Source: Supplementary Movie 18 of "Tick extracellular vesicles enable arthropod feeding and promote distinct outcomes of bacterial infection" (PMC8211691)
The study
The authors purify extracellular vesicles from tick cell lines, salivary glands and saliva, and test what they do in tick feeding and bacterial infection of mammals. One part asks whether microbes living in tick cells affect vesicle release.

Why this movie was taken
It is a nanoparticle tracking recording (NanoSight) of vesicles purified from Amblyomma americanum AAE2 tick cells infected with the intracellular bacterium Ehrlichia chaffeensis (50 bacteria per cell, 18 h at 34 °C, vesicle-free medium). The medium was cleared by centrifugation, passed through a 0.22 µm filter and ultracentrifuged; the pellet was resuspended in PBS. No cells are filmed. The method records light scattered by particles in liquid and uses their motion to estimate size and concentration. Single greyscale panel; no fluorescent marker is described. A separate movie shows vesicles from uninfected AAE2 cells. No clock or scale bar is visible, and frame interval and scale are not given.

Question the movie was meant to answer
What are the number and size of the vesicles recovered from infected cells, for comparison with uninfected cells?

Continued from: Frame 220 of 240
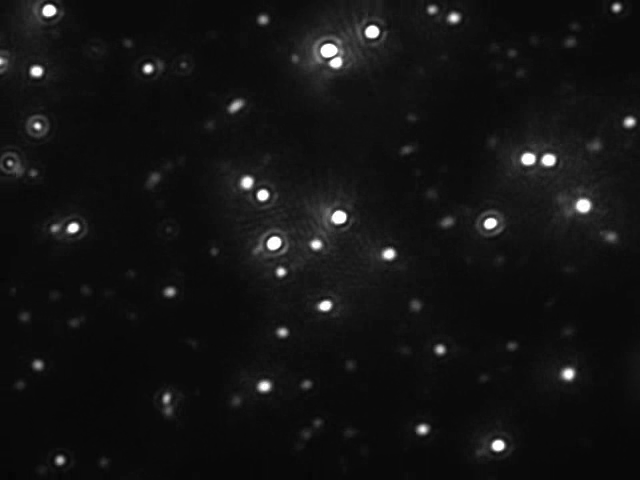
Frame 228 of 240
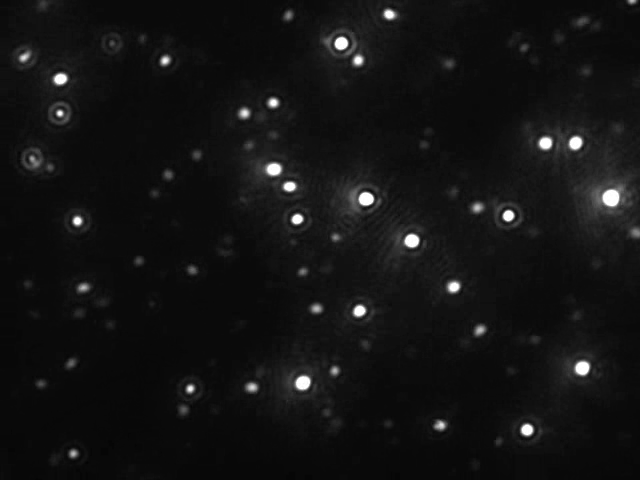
The vesicles' contacts continue to open within the shared flow, so binding looks weak or absent. In the upper triangle, the small member sinks back into its lower partner's glare, then draws away until a clear dark gap separates them at over one and a half times the starting spacing. The right-hand pair nearly touches midway, then widens to about half again its starting spacing. The merged spot below that pair is the exception: it stays single and brightens, so a doublet, or one particle hidden in another's glare, remains possible.

At the left, a faint particle brightens strongly for a few frames and then fades, as expected of passage through the focal depth. In the central cluster, one bright member dims and stays dimmer, while a neighbour repeatedly flickers, so brightness still cannot give size.

The oblong particle at the upper left is round again almost at once, supporting blur or optics over pairing. Other particles leave at the top and right edges.

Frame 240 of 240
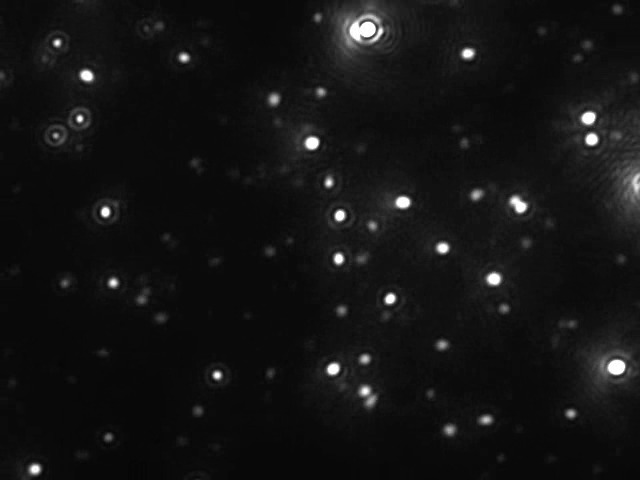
The vesicles end the recording as they began, dispersed and diffusing within a shared flow, with brief contacts but no demonstrated fusion. The right-hand pair closes until its spots join midway, then pivots from side by side to stacked and reopens a clear gap. Weak adhesion or crossing at different depths could both do this.

In the upper triangle, the small member returns to its lower partner, so its earlier departure was not final. It dims steadily on the way, as if leaving focus, and vanishes into the glare. A few frames later a spot emerges at the partner's lower left and becomes very bright. This may be the same vesicle or another one, since a separate faint particle lies just to the upper left, so the return is weak evidence of attraction. Two other contacts form late and stay unresolved: a brightening particle reaches a ringed neighbour below the right-hand pair, and two faint particles beneath the lower central scatterer come into focus together and touch.

Others enter or leave focus while the strongest scatterer exits at the right. Overlap and turnover complicate tracking, so particle number and size require drift-corrected tracks and averaged counts. Only the same analysis of uninfected AAE2 cells can show what *Ehrlichia* changes.

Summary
AAE2 tick cells shed vesicles into their medium; here the purified particles, probably mostly vesicles, move passively in PBS. Smaller vesicles diffuse faster, so size can be calculated from the random part of their motion. Times are frame numbers because the interval is unknown.

At frame 1 the preparation is dispersed, with a couple of dozen strong scatterers among many faint ones. A shared drift, right and slightly upward, carries the particles throughout, about 15% slower in the left third of the field. Each particle adds random steps about as large as the drift. Close contacts repeatedly form and open: the upper trio exchanges partners through frames 31–93, the upper-left pair touching at frame 107 separates by 127, and the lower-left pair touching at 190 opens by 203. No fusion is demonstrated, though contacts at frame 240 remain unresolved. Particles brighten and fade as they probably cross the focal depth, and others enter or leave with the flow. This turnover reflects transport, not release or lysis, and the particles remain dispersed at the end.

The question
The movie answers this only partly. On average about 83 particles are detectable per frame, about 36 of them bright. The companion recording of uninfected AAE2 cells, analysed the same way, shows about 37 and 13. The infected-cell sample as filmed is therefore two to three times more crowded. That is not yet a concentration difference, because dilution and replicates are unknown. Another uninfected AAE2 recording in the same study shows about as many particles as the infected one, nearly all faint, probably at different settings.

Sizes look broadly similar. If the paired recordings share scale and frame rate, infected-cell particles diffuse roughly 15–25% more slowly, which would mean modestly larger particles, close to the uncertainty. Within this movie the brightest particles diffuse about a quarter more slowly than the faintest, so brightness tracks size only weakly. Absolute diameters need scale, frame interval, temperature and viscosity.

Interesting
First, particles meet often but rarely stay together (frames 31–93, 107–127, 190–203). Bright particles lie close to one another about as often (0.97–1.19 times) as random placement predicts. The same measure finds a clear excess at the closest separations in another recording of the study, from uninfected *Ixodes* cells. Most encounters are therefore probably chance overlap in projection. Confidence is moderate to high against strong attraction, but overlaps smaller than a spot are unresolved. The last approach in the upper triangle (frame 240) is weak evidence because identity is lost in the glare. Three-dimensional tracking at several dilutions would test this.

Second, rare very strong scatterers appear (frames 107, 203 and 240). They could be large vesicles, aggregates formed during pelleting, or bacterial material. The one followed from about frame 58 diffuses as fast as other bright particles and later dims to an ordinary spot (frames 176–184). Its glare may therefore reflect position in the beam or dense content more than great size. Similar strong scatterers occur in the uninfected recording, so they are not specific to infection. Cryo-electron microscopy, detergent sensitivity, and vesicle and *Ehrlichia* markers would identify them.

Third, some particles flicker reversibly (frames 17, 48 and 212). Irregular vesicles or doublets may be tumbling, but focus changes or interference could do this, so confidence is low. Polarised-scattering tracks with spherical bead controls, plus cryo-electron microscopy of shape, would test it.

